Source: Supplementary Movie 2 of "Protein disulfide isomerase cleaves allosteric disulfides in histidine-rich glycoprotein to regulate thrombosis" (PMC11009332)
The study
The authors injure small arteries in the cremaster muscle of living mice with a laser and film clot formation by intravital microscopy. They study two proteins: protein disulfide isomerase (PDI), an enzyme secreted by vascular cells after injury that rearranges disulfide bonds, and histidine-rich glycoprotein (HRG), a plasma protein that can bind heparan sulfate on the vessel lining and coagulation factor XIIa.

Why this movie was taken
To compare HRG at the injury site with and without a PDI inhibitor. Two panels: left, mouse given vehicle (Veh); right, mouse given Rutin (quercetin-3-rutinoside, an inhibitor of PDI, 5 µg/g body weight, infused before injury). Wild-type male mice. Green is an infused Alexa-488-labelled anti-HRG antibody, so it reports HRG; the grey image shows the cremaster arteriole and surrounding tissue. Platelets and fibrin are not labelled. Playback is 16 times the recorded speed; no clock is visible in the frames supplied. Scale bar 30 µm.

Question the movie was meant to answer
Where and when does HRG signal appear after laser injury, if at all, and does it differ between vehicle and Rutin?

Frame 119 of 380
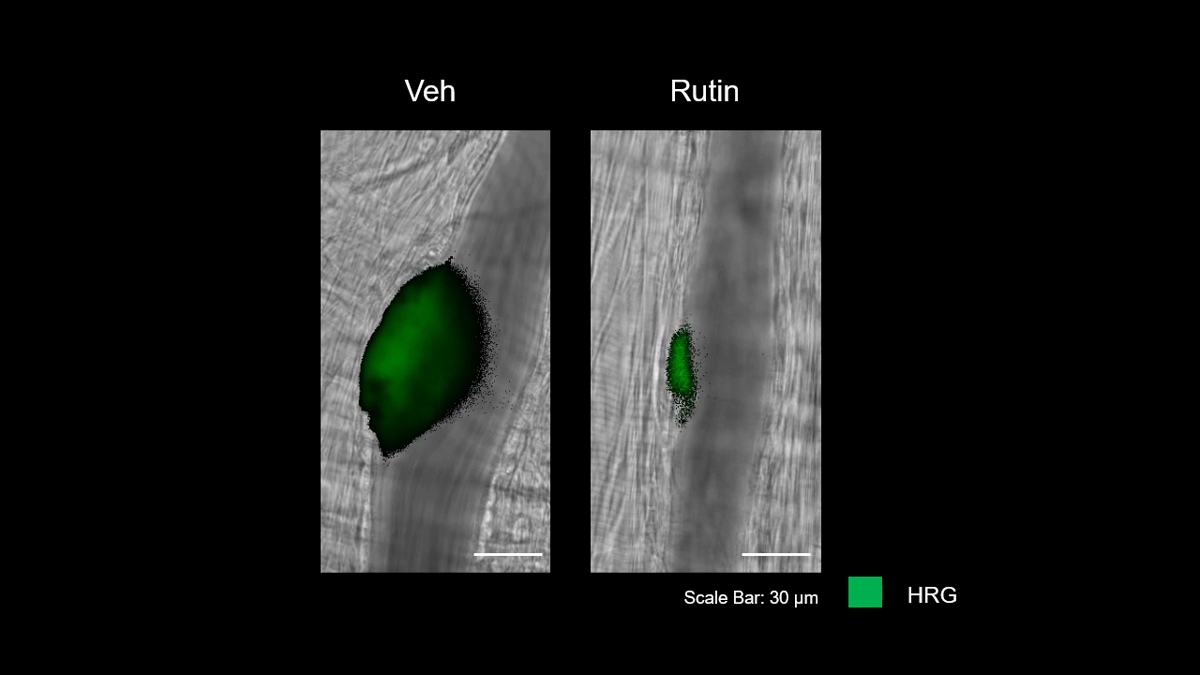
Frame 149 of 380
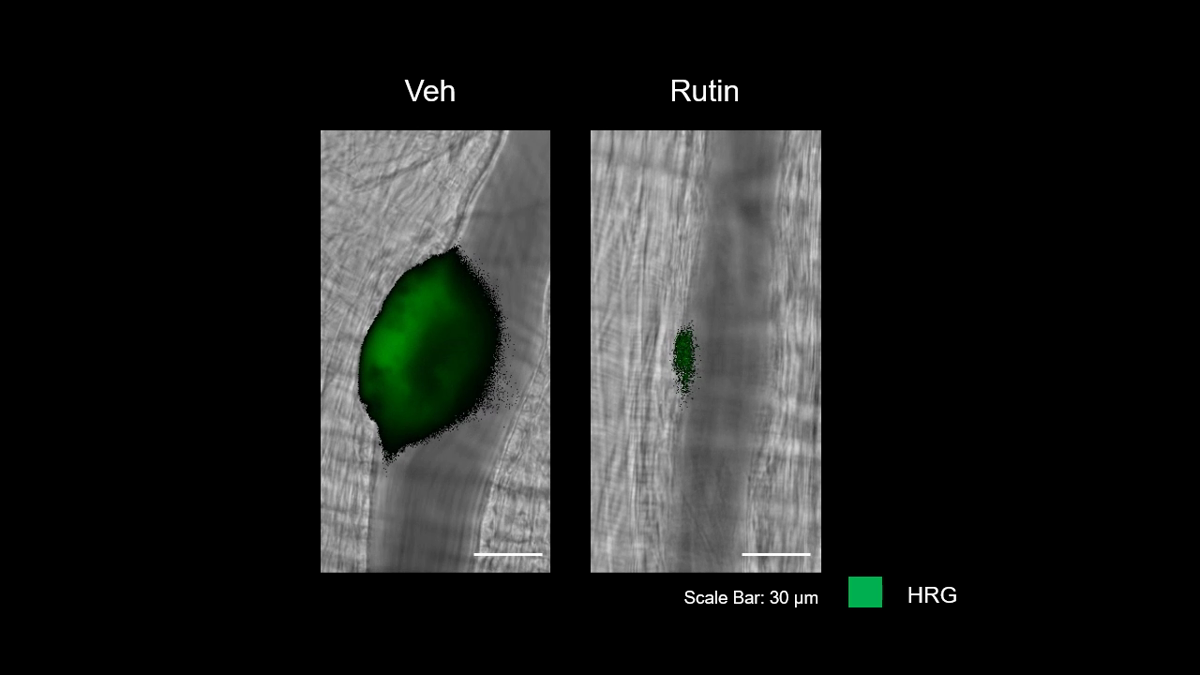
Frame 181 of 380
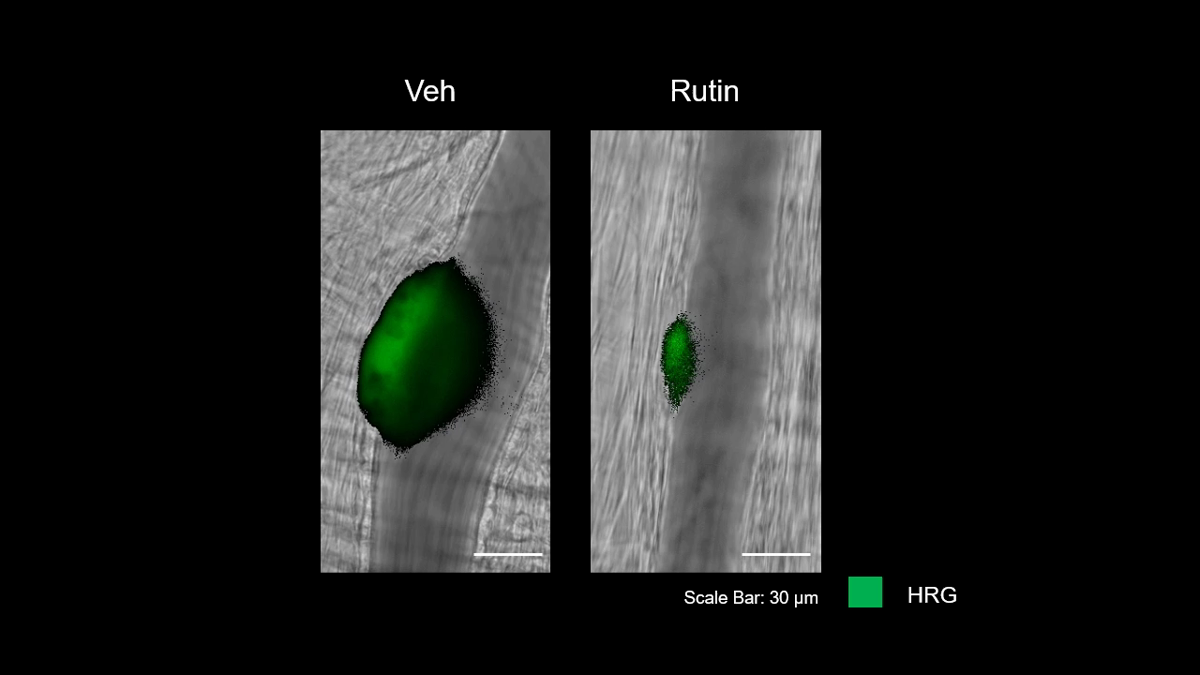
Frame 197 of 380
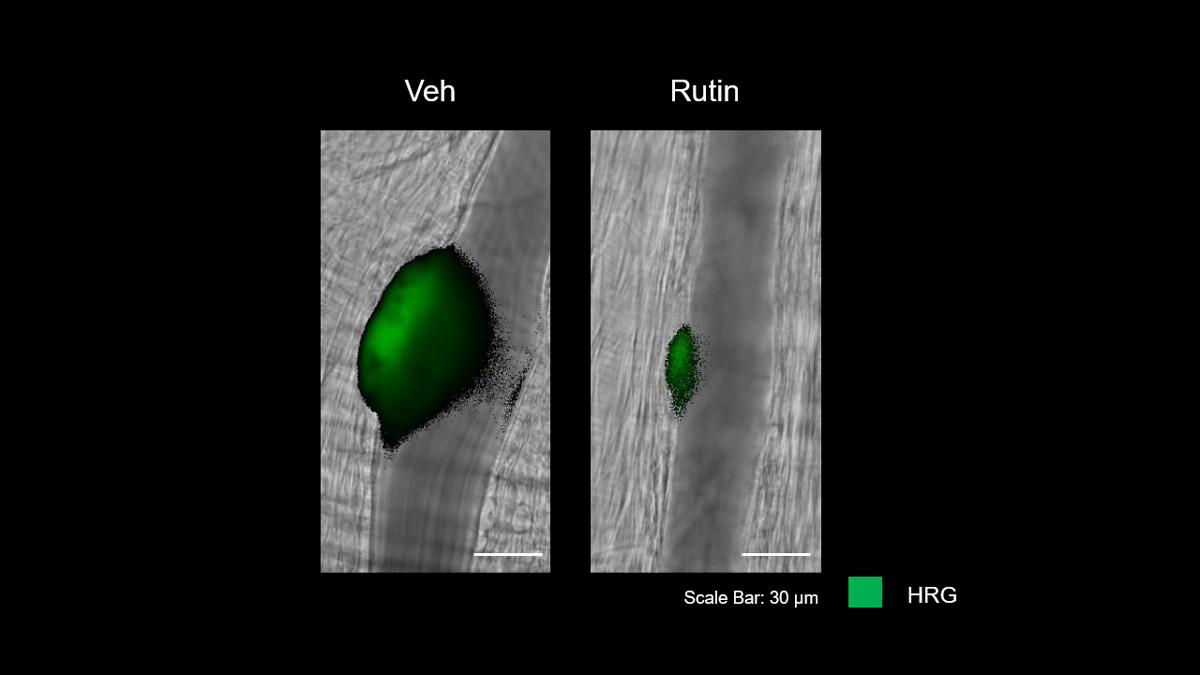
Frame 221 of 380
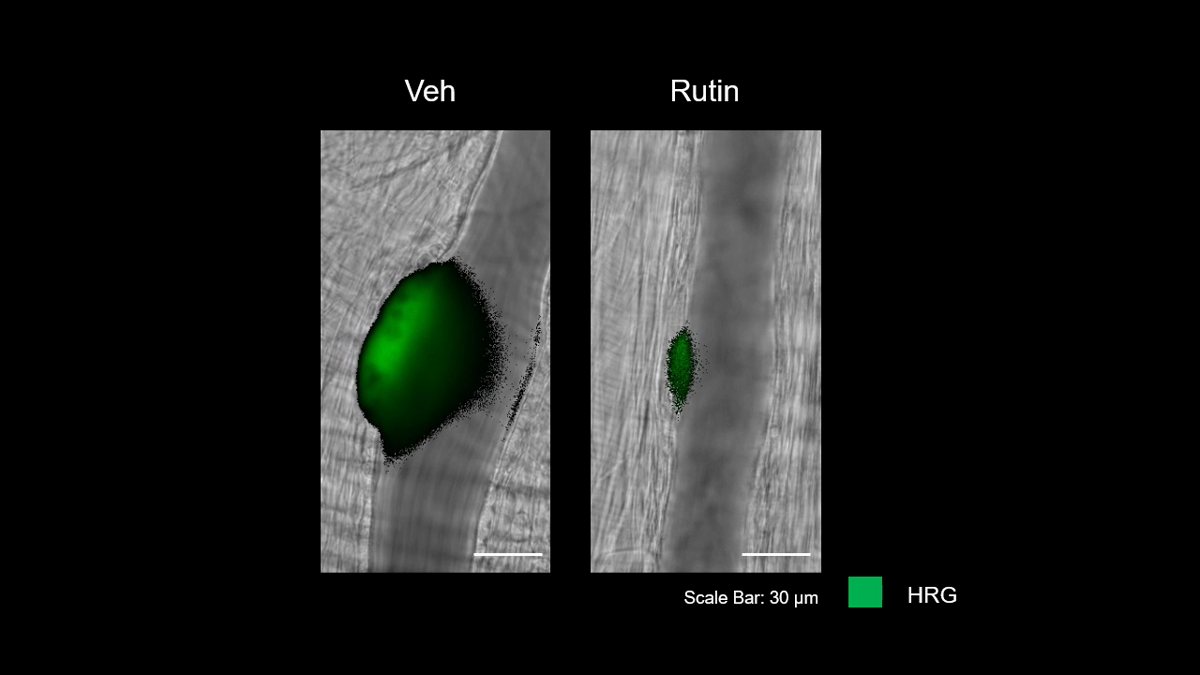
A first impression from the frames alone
HRG content keeps rising long after the deposit stops growing. The outline changes little after about frame 149, but the wall-side band brightens through frame 370. Platelet thrombi in this laser model are known to grow quickly and then shrink to a smaller stable size, so HRG here does not follow the usual platelet time course. It behaves more like a protein loading a fixed scaffold, such as damaged wall matrix, fibrin, or plasma trapped in a compacting core. Continued loading would let HRG act late, for example by restraining factor XIIa after the platelet phase. The role is a guess, and slow antibody penetration into a deposit already full of HRG would look the same.

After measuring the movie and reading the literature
Clot keeps gaining HRG after it stops spreading
In two of two untreated mouse-artery clots filmed, the antibody signal for the plasma protein HRG kept brightening after the deposit had nearly stopped spreading, and in the one where platelets were labelled it did so while they left; the authors already plot this, and their directly labelled HRG does not show it.

When a small artery is injured by laser, platelets pile up and then many leave. Does HRG, a plasma protein, follow them? In this movie its deposit nearly reaches its final outline by frame 149, yet peak brightness climbs a further 73% and total brightness 30%, against 6% in area. Nothing saturates, and tissue brightness is steady. Aligned to the tissue, the climb sits along the injured wall, while lumen-side brightness stays level from frame 181 to 370. So the rise is real, although it is not the whole core, and a dim spur adds area late.

The main movie has no platelet label. Movie 1 has: in its vehicle panel total HRG rises 1.7-fold from frame 200 to the end while total platelet signal ends at a fifth of its peak. HRG rises even inside the zone losing platelets. The late rise is therefore present in 2 of 2 vehicle deposits filmed, and separate from platelets in the 1 that can test it. The wall restriction is not general: in Movie 1, 82% of the footprint brightens, including a far-wall patch. Isotype IgG does not rise late, and with eptifibatide there is no net late gain.

The authors already plot this. Fig. 4b shows HRG climbing to 180 s and Fig. 4c shows platelets falling after about 90 s; a figure in the peer review file overlays the two. The text discusses only the early phase. Other vehicle groups weaken the pattern: Figs 5d and S7b largely level off after 50-70 s.

The main doubt is the reporter. Antibody reaching HRG slowly would look the same, and flat isotype IgG excludes simple trapping but not slow binding. The tests that would decide, late antibody addition and photobleaching, cannot be run here. The closest published one goes against continued loading: HRG carrying its own dye in HRG-null mice peaks within about 20 s and is gone by about 90 s. It is faint and noisy, and caption and Methods disagree on the label, so it does not settle the matter.

Fibrin also stays or builds as platelets leave, so it is a candidate scaffold, but HRG and fibrin were never filmed together. Vitronectin, another PDI substrate, likewise remains on the wall past the platelet peak, though it peaks rather than climbs.

Conclusion: a real signal rise, repeated once and already plotted. Whether it is new HRG, what holds it, and any late restraint of factor XIIa are untested.

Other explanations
1. Slow antibody labelling of HRG already in place (about 30%). For: only an antibody reports HRG in both movies, and Fig. 8d is transient. Against: Fab IgG diffusion has been measured in fibrin gels, where the fibrin network is described as no strong barrier to protein diffusion (for thrombin; PMC3681659), and isotype IgG levels off early. Non-binding IgG cannot rule out slow binding; not excluded.
2. Compaction or out-of-plane thickening in a projected image (about 12%). For: in the main movie lumen-side pixels dim while wall-side ones brighten. Against: total signal rises, and in Movie 1 nearly all pixels rise. Depth was not imaged.
3. Fibrin as scaffold rather than heparan sulfate (sub-case of the best explanation, about even). For: similar late timing of fibrin; HRG binds fibrin(ogen), a 2011 paper cited in checks but not opened. Against: eptifibatide is said to spare fibrin yet cuts HRG, and Movie 4 control fibrin plateaus from about frame 200 rather than rising to the end.
4. Display scaling, saturation, drift (about 3%): checked, checks.
5. Platelet-channel bleed-through (about 2%): IgG panel has negligible green under bright platelets, and HRG rises as platelets fall.

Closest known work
PMC11009332 (source, opened) is the nearest: Fig. 4b-c and review Figure I show the same divergence in groups. Left as new: only pixel-level detail (where in each deposit the gain occurs) and the unremarked mismatch with Fig. 8d.
PMC5321760 (opened): vitronectin, another PDI substrate, same model; on the wall before platelets, peaks at 80-100 s and remains after 200 s. Same: retained past the platelet peak. Differs: peaks rather than climbs.
PMC3681659 (opened): laser thrombi grow by platelets, then stabilise with a rising fibrin share at the surface; no HRG.
PMC7468120 (opened): HRG in fibrin clots, patients; no time course.
PMC13004377 (abstract only): three-stage thrombus dynamics with a thrombin-confined core.

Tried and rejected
My own earlier reading that the late gain is wall-restricted in general: rejected, since it holds in 1 of 2 deposits. Display rescaling, saturation, drift, near-duplicate frames (3 pairs): checked, not the cause. Rutin panel as a 'no late rise' control: too small and unsteady, and its fall disagrees with the slow rise in Fig. 5d. Eptifibatide: no net gain in the footprint, 44% of pixels down and 21% up, but its brightest zone rises; unregistered, so movement possible, and its group curve in Fig. 4b creeps up. A saturating fit (time constant about 211 frames) is not relied on, because the slope does not fall steadily. Seconds per frame (about 0.53) assumes 30 fps, so frames are reported.

